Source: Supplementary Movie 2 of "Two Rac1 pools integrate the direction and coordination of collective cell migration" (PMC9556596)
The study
The authors film border cells, a small cluster of epithelial cells that migrates as a group inside the Drosophila egg chamber, in dissected live egg chambers. They use light-controlled proteins to change the activity of the small GTPase Rac1 at chosen places within cells, and ask what it does there.

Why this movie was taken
It is one of the local Rac inhibition tests. The border cells express PA-RacT17N, a photoactivatable dominant-negative Rac, and LifeAct-RFP, which labels F-actin (shown in grey; brighter means more F-actin). Blue light is applied about every 30 s to a 5 µm spot on the 'cable' (F-actin along the outer edge of the group) of a leader cell; the label reads 'PARacT17N at cable'. The supplement says dotted circles mark the illuminated region. Single panel; images come from z-stacks (13-17 planes, 1.5 µm apart) taken every 30 s. The printed clock runs from 0' to 22.5' (minutes). Scale bar 10 µm.

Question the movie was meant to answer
Does inhibiting Rac locally at the cable of a leader cell change F-actin or cell shape, in that cell or in the other cells of the group?

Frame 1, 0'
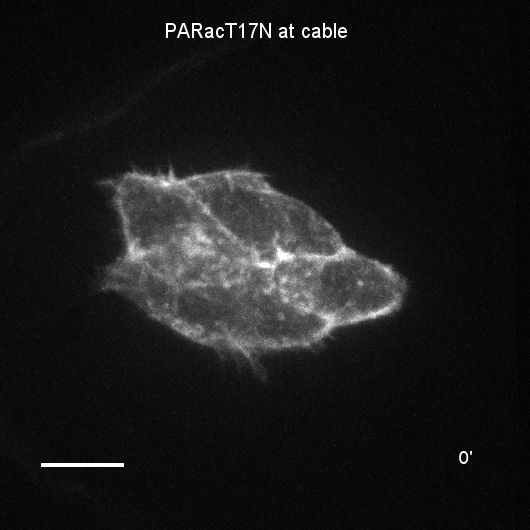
Border cells travel as one cohesive group, about six epithelial cells carrying two polar cells, squeezing between nurse cells toward the oocyte. From other work, guidance receptors raise Rac1 activity most in the leader, where Rac drives branched actin assembly and protrusion. E-cadherin junctions hold the cells together, and F-actin with myosin II along the outer edge forms a supracellular cable that can bear tension around the group. PA-RacT17N should, when lit, compete for the exchange factors that activate Rac, lowering Rac activity locally. The test is whether weakening it at one leader's cable stays a local matter or is felt by neighbours through shared cortex and junctions.

At the start the group is compact and elongated, and LifeAct outlines a nearly continuous outer cortex, so the cable looks intact. One cell tapers ahead of the others as a short, blunt front with strong F-actin along its sides; it is probably the leader, although no illumination circle is visible yet. F-actin is also dense where this cell meets its neighbours and at the group's centre, perhaps around the polar cells. Fine spikes on the flanks and at the opposite end show that followers also make small protrusions before any visible response.

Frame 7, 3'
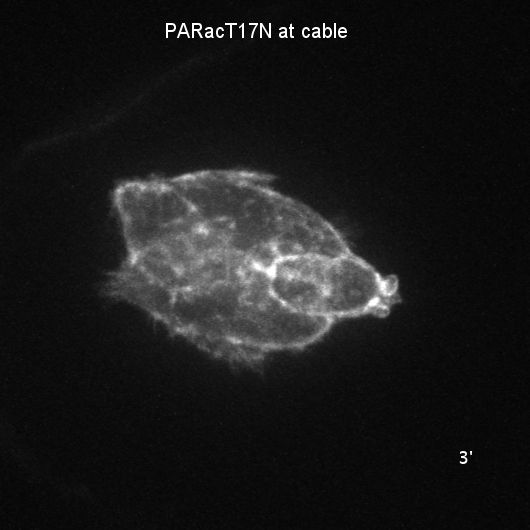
The leader is changing from a protruding front to a contracting, blebbing one. F-actin first concentrates at its tip and a small cap pushes out over about 1–1.5 min. The main cortex then draws back roughly 3 µm, and by 2.5–3 min rounded blisters rimmed with F-actin sit ahead of it. Their shape suggests blebs: cortical tension raises pressure, membrane bulges where the cortex is weak, and actin reassembles beneath it. Lower Rac would reduce branched actin support and could let Rho and myosin II dominate, though myosin is not imaged here; light damage could also cause blebbing.

The leader's rear and side boundaries become smoother and more sharply outlined by F-actin, as if the whole cell is rounding up. One neighbour is already answering: the follower beside the leader has a bare outer edge until 1 min, then faint, short spikes sprout close to the leader contact from 1.5 min and are still there at 3 min. Elsewhere spikes on the rear shoulder and one flank have shortened, while a tuft at the back persists. A response beyond the leader is therefore possible within two minutes, but spikes turn over normally, so it is not yet convincing.

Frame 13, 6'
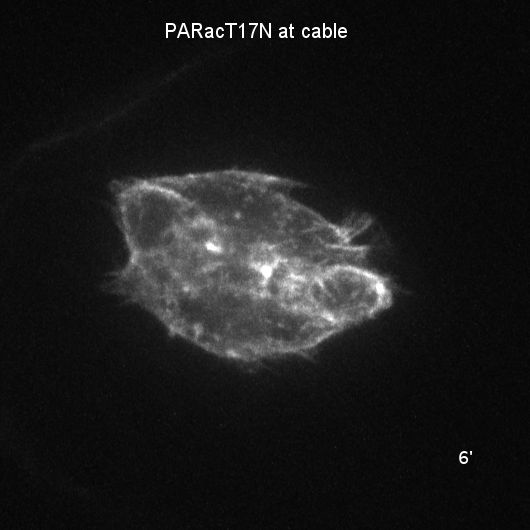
Protrusive activity is shifting from the leader to the follower beside it. The leader reabsorbs its blisters by about 4.5 min and keeps a rounded front under a thick band of F-actin; a single bleb swells at the tip at 5.5 min and is taken back by 6 min. It neither retracts much further nor rebuilds a broad forward protrusion, which fits low Rac and a contractile cortex.

The follower's faint spikes keep growing. They lengthen from 3.5 to 5 min, and by 6 min F-actin bundles and a ruffled fan point forward while the cortex there loses its smooth arc. At 6 min a very faint, thin process also reaches just past the leader's tip, though its owner is not clear. The follower has probably raised its own Rac activity. In other work, border cell groups confine Rac activity and protrusion to the leader through a Rab11- and Moesin-dependent exchange between cells (PMC6718686), so a leader with low Rac may stop restraining its neighbours. Altered tension through the cable or junctions could carry that signal, though a spontaneous protrusion remains possible.

The opposite flank has fewer spikes than at the start, so the followers are not all responding alike.

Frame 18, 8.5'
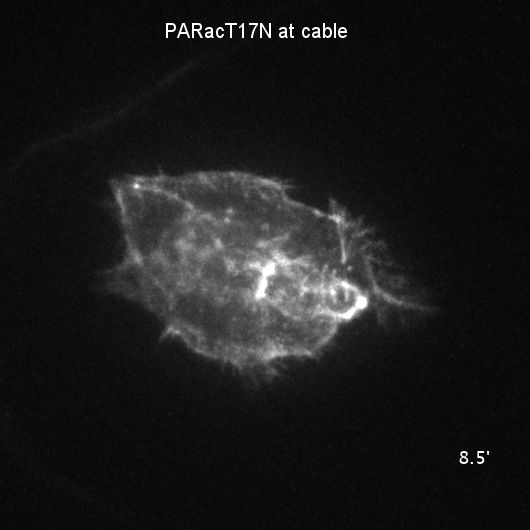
The leader is now contracting strongly while its neighbour takes over the front. From about 7 min the leader's forward part narrows and draws back, and by 8.5 min its tip is a small, tight knot of dense F-actin, about 3 µm behind its 6-min position. A small bulge appears at the tip at 8 min and is gone by 8.5 min, as expected of a bleb under cortical tension. F-actin also builds up along the leader's rear, near the group's centre, into a bright bar. The whole cell is therefore probably contracting, well beyond the lit spot, perhaps through myosin II.

A thin process passes the leader's tip at 6.5 min. By 7–7.5 min it can be followed back along the leader's side toward the neighbouring follower, whose bundles point the same way, and by 8.5 min the two are joined in a broad, spiky fan reaching about 8 µm beyond the leader's tip. Sustained growth makes a chance protrusion less likely. Midway along the opposite flank, a cell set behind the one touching the leader regrows a tuft of spikes, and the rear fan widens, so the flank's quietening at 6 min was temporary. Release of several followers fits, but one group cannot prove it.

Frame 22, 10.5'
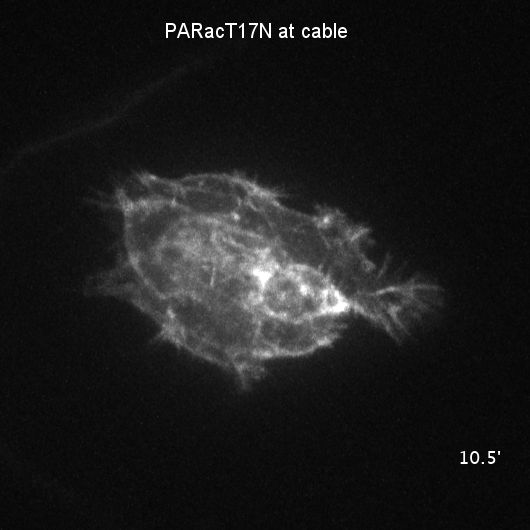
The leader stays contracted while protrusive activity spreads among the followers. Its body has become a compact teardrop outlined by F-actin, and its tip draws back about 2 µm further, mostly between 9.5 and 10 min. The bright bar at its rear shrinks to a small patch, so that accumulation was transient, but dense F-actin returns at the tip by 10.5 min. Sustained cortical contraction is still the likeliest explanation.

The neighbouring follower keeps a ruffled, spiky edge beside the leader. The foremost fan meets the leader's tip through a bright, narrow stalk, which might suggest that the leader made it. However, a fainter sheet also runs from the fan back to the follower's spiky edge, clearest from 8.5 to 10 min, so the follower is the likelier owner and its protrusion is probably wrapping around the leader's front. A contribution from the leader cannot be excluded.

Behind, a follower at the rear shoulder grows new spikes from 10 min, the rear fan reaches about 1.5 µm farther back than at 8.5 min, and the mid-flank tuft gathers into one narrower projection. Release of distant followers becomes more plausible, though spontaneous turnover could contribute.

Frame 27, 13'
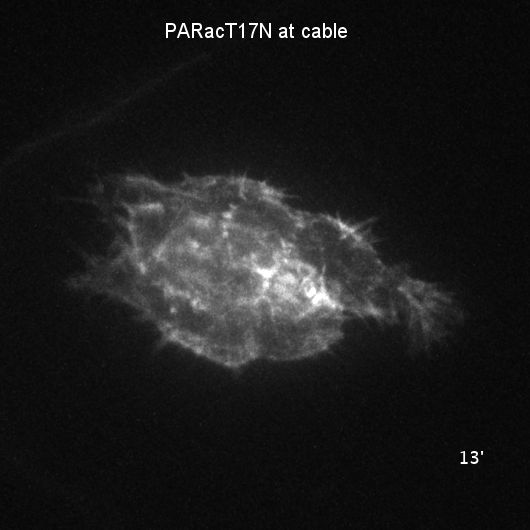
The follower beside the leader now takes over the front, while the leader rounds up behind it. The leader changes from a teardrop to a nearly round cell by 12 min, its tip drawn back into a dense F-actin knot. Its rear contact has hardly moved since the start, so it has shortened from the front to roughly half its first length, about 16 to 9 µm. By 13 min the knot has loosened into patches and the leader's outline is less distinct, partly perhaps because the follower overlaps it in depth. Continued cortical contraction with little Rac-driven protrusion would explain the rounding.

The fan's narrow stalk widens from 11.5 min, and by 12 min its bundles lead back into the neighbouring follower, apart from the leader's tip. By 13 min that cell's body extends into the fan, which makes leader origin unlikely. The follower is probably sustaining Rac-driven actin assembly as its body moves in behind.

Rear followers also extend broader, spikier protrusions, reaching about 2 µm farther back than at 10.5 min. On the opposite flank an F-actin boundary now separates two cells: the tuft belongs to the rearward one and shrinks to a small point, while the forward one, touching the leader, has only a few short spikes. Release is therefore uneven between cells, and spontaneous turnover may still contribute.

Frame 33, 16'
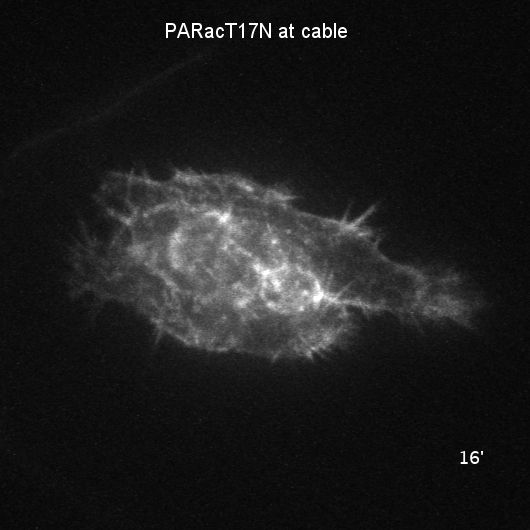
The follower has turned its protrusion into a new leading front, while the original leader stays small, round and behind it. The fan narrows to a spiky point by about 14–14.5 min, then broadens again as the cell's body fills in behind it. By 16 min a continuous tapered cell reaches 2–3 µm further forward than at 13 min, and the stalk is gone. Its F-actin-rich tip implies continuing actin assembly, probably driven by Rac, while the smooth flanks could be under tension.

The leader's F-actin patches resolve by 14.5 min into a compact ring, brightest at its tip and rear contact, then the rear spot dims by 16 min. Cortical contraction therefore probably persists, although part of this cell may lie beneath the follower.

The two cells of the opposite flank behave differently. The rearward one loses its small point by 14 min, whereas the forward one, which touches the leader and had carried only a few short spikes, grows more along its forward edge from about 14 min. The rear fan reaches its farthest back by about 14 min and then persists, more diffuse. Both of the leader's neighbours are now protrusive, which strengthens the case for release, though without a control group chance turnover remains possible.

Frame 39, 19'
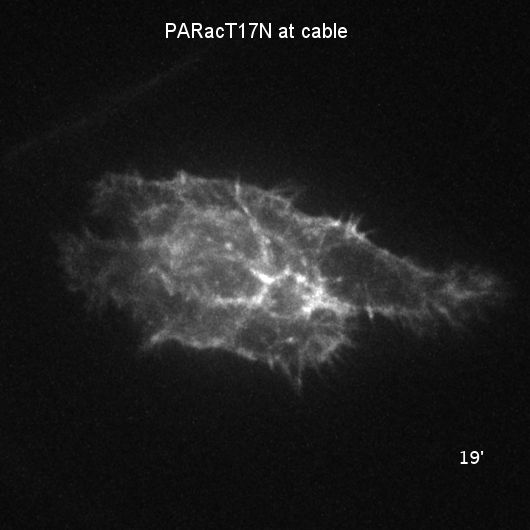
The original leader stays contracted while F-actin strengthens along its contacts, and protrusion remains with the followers. The leader's small ring persists, and the rear contact that had dimmed at 16 min brightens again from about 17 min into a branched junction. By 18–19 min an F-actin bar runs rearward from it, probably along a boundary between neighbours. A straight bundle, clear from 16.5 min, reaches from near this junction almost to the outer edge by 19 min. These contacts may be bearing contractile load, though straightness alone cannot show tension and myosin is not imaged.

The new front cell keeps its tapered body and pushes its ruffled tip about 2.5 µm forward, adding spikes along the side facing the old leader. The forward follower on the opposite flank lengthens its spikes from 17 min, with one projecting well outward through to 19 min. The rear fan holds the reach it gained by 14 min to within about 1 µm, so the group stays extended at both ends, now about 54 µm long against 38 µm at the start, rather than simply advancing. Protrusion is therefore multidirectional, consistent with lost restraint from the leader.

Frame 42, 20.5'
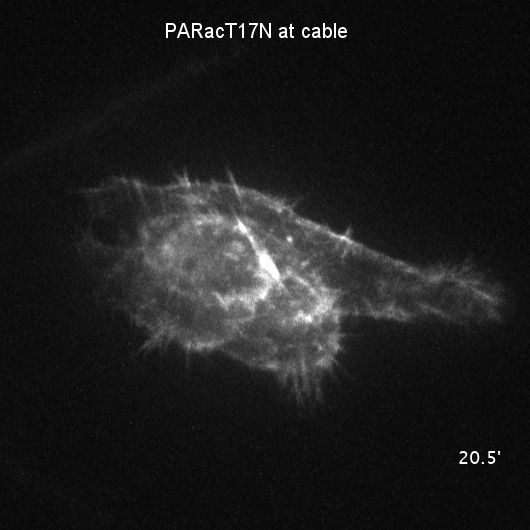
F-actin is now concentrated along one internal contact while the forward followers stay protrusive. The straight bundle almost fades at 19.5', then returns by 20' as a dense rod beside a large rounded body. By 20.5' its F-actin is packed near the old leader's rear contact, while a thin extension crosses the group's outer edge. Such alignment could reflect a contact pulled taut by contractile actin. But the rear fan dims, and its edge seems to draw in by about 2.4 µm, in the same half-minute step in which the rod appears, so the group may have rolled or shifted in depth, and neither change is secure as contraction or retraction. The leader's ring and rearward bar also become more broken, so its contraction may be easing or its cortex may be covered.

The forward follower on the opposite flank turns its single long spike into a comb of parallel spikes reaching further out, strengthening the case for its sustained release. The front cell broadens its tip without clearly advancing, and its outer flank straightens.

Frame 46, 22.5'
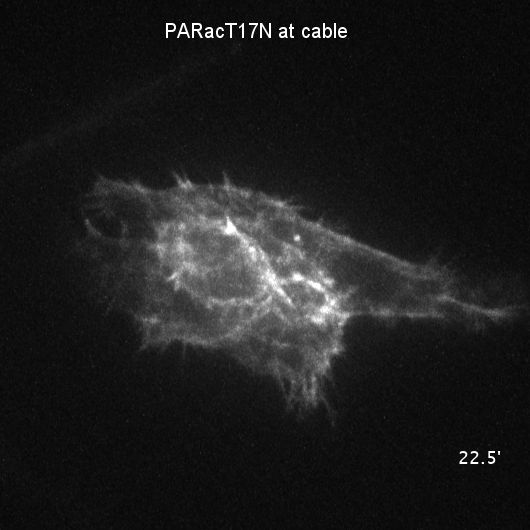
The two followers beside the old leader now carry forward protrusion, while the leader stays small and round. The forward follower on the opposite flank turns its comb of spikes into a broader projection: by 21.5–22' its cell edge has filled in behind the spikes, which still tip it at 22.5'. The front cell's broad tip narrows from 21' into a thin, F-actin-rich process that reaches at least 2 µm further ahead, to the limit of the imaged field, so actin assembly, probably Rac-driven, may now be focused at a smaller site.

The leader's F-actin flares at its front at 21', then resolves into a clear ring by 22', so my suggestion that its contraction was easing looks wrong. The internal rod spreads along the edge of the large rounded body, becoming beaded and then thinner, which favours contact-associated cortex being remodelled.

The rear keeps a faint sheet and sharpens one small, curved edge, without rebuilding the wide fan. Overall, the movie fits Rac loss at one cable causing whole-cell contraction and follower release, but one group without a light control cannot establish cause.

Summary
Border cells migrate as a cohesive group, joined by cadherin junctions and a shared outer F-actin cable. From other work, Rac activity and protrusion are normally confined to the leader (PMC6718686). At 0' one tapered leader heads a compact group. By 3' its cortex draws back about 3 µm and blebs form, and by 6' it is rounded under thick tip F-actin. It contracts strongly from 7' to 8.5', is nearly round and about half its starting length by 12', and stays small and F-actin-rimmed to 22.5'. Meanwhile the adjacent follower, bare-edged until 1', shows faint spikes from 1.5', grows bundles from 4–6', passes the leader's tip by about 7', moves its body into the protrusion by 13', and ends as a tapered new leader whose tip lies at least 14 µm beyond the old one's starting position, at the edge of the imaged field. The opposite follower touching the leader protrudes steadily only from about 14'; a tuft farther back on that flank, from another cell, comes and goes by 14'. The rear fan extends about 5 µm backward between 8' and 14', and holds until it fades abruptly at 20'. Low Rac with dominant myosin contractility, relayed through cable or junctions, probably explains this, but neither was measured.

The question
Partly. F-actin and shape change in the presumed target cell and in others. The leader loses its protrusive front, contracts and keeps dense cortical F-actin (0' against 6', 13' and 22.5'). Its adjacent follower protrudes at 6' and leads by 13'; the opposite follower is clearly protrusive at 19' and 22.5', and rear cells from 13' to 19'. The leader's first visible changes, at 0.5–1', precede the follower's first spikes by only about a minute, so the order fits release but is a weak argument. In the study's companion movie, a group with the same photoactivatable protein lit at its leading protrusion also lost that protrusion, but rounded up from about 42 to 29 µm over 20' without clear new side protrusions. Light on this protein is thus not enough by itself to make followers protrude, and the site may matter, although that is again one group with a different starting shape. The movie cannot establish cause: no illumination circle is visible, so the target is inferred, there is no light-only control, and Rac activity, myosin and tension are not imaged. Followers also had spikes at 0'.

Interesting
First, the two neighbours respond at different times, about 1.5' and 14'. Restraint may be lost first near the lit spot, or the adjacent cell may already be primed by guidance cues. The delay is clear here, its cause uncertain. Lighting either side of the leader while imaging a Rac FRET sensor would test this.

Second, the group lengthens rather than translocates, from about 38 to 54 µm: the new front extends far ahead while the rear first moves slightly backward and ends near its starting place. Front and rear may be uncoupled when contractility is disorganised, or the body may simply lag. I am confident of the stretching, less of the meaning. Longer movies with tracked nuclei, with and without light, would help.

Third, a straight bundle from about 16.5' becomes a dense F-actin rod at 20' beside a large rounded body. That body, roughly 14 by 10 µm, is about as large as the leader was at the start, so an overlying border cell or the central polar pair fits better than one polar cell. The rod may be a contact bearing contractile load, or a structure brought into view by a change in depth, since the rear fan fades at the same moment. My confidence is low. Myosin and E-cadherin imaging, a polar-cell marker and laser cutting would distinguish these.

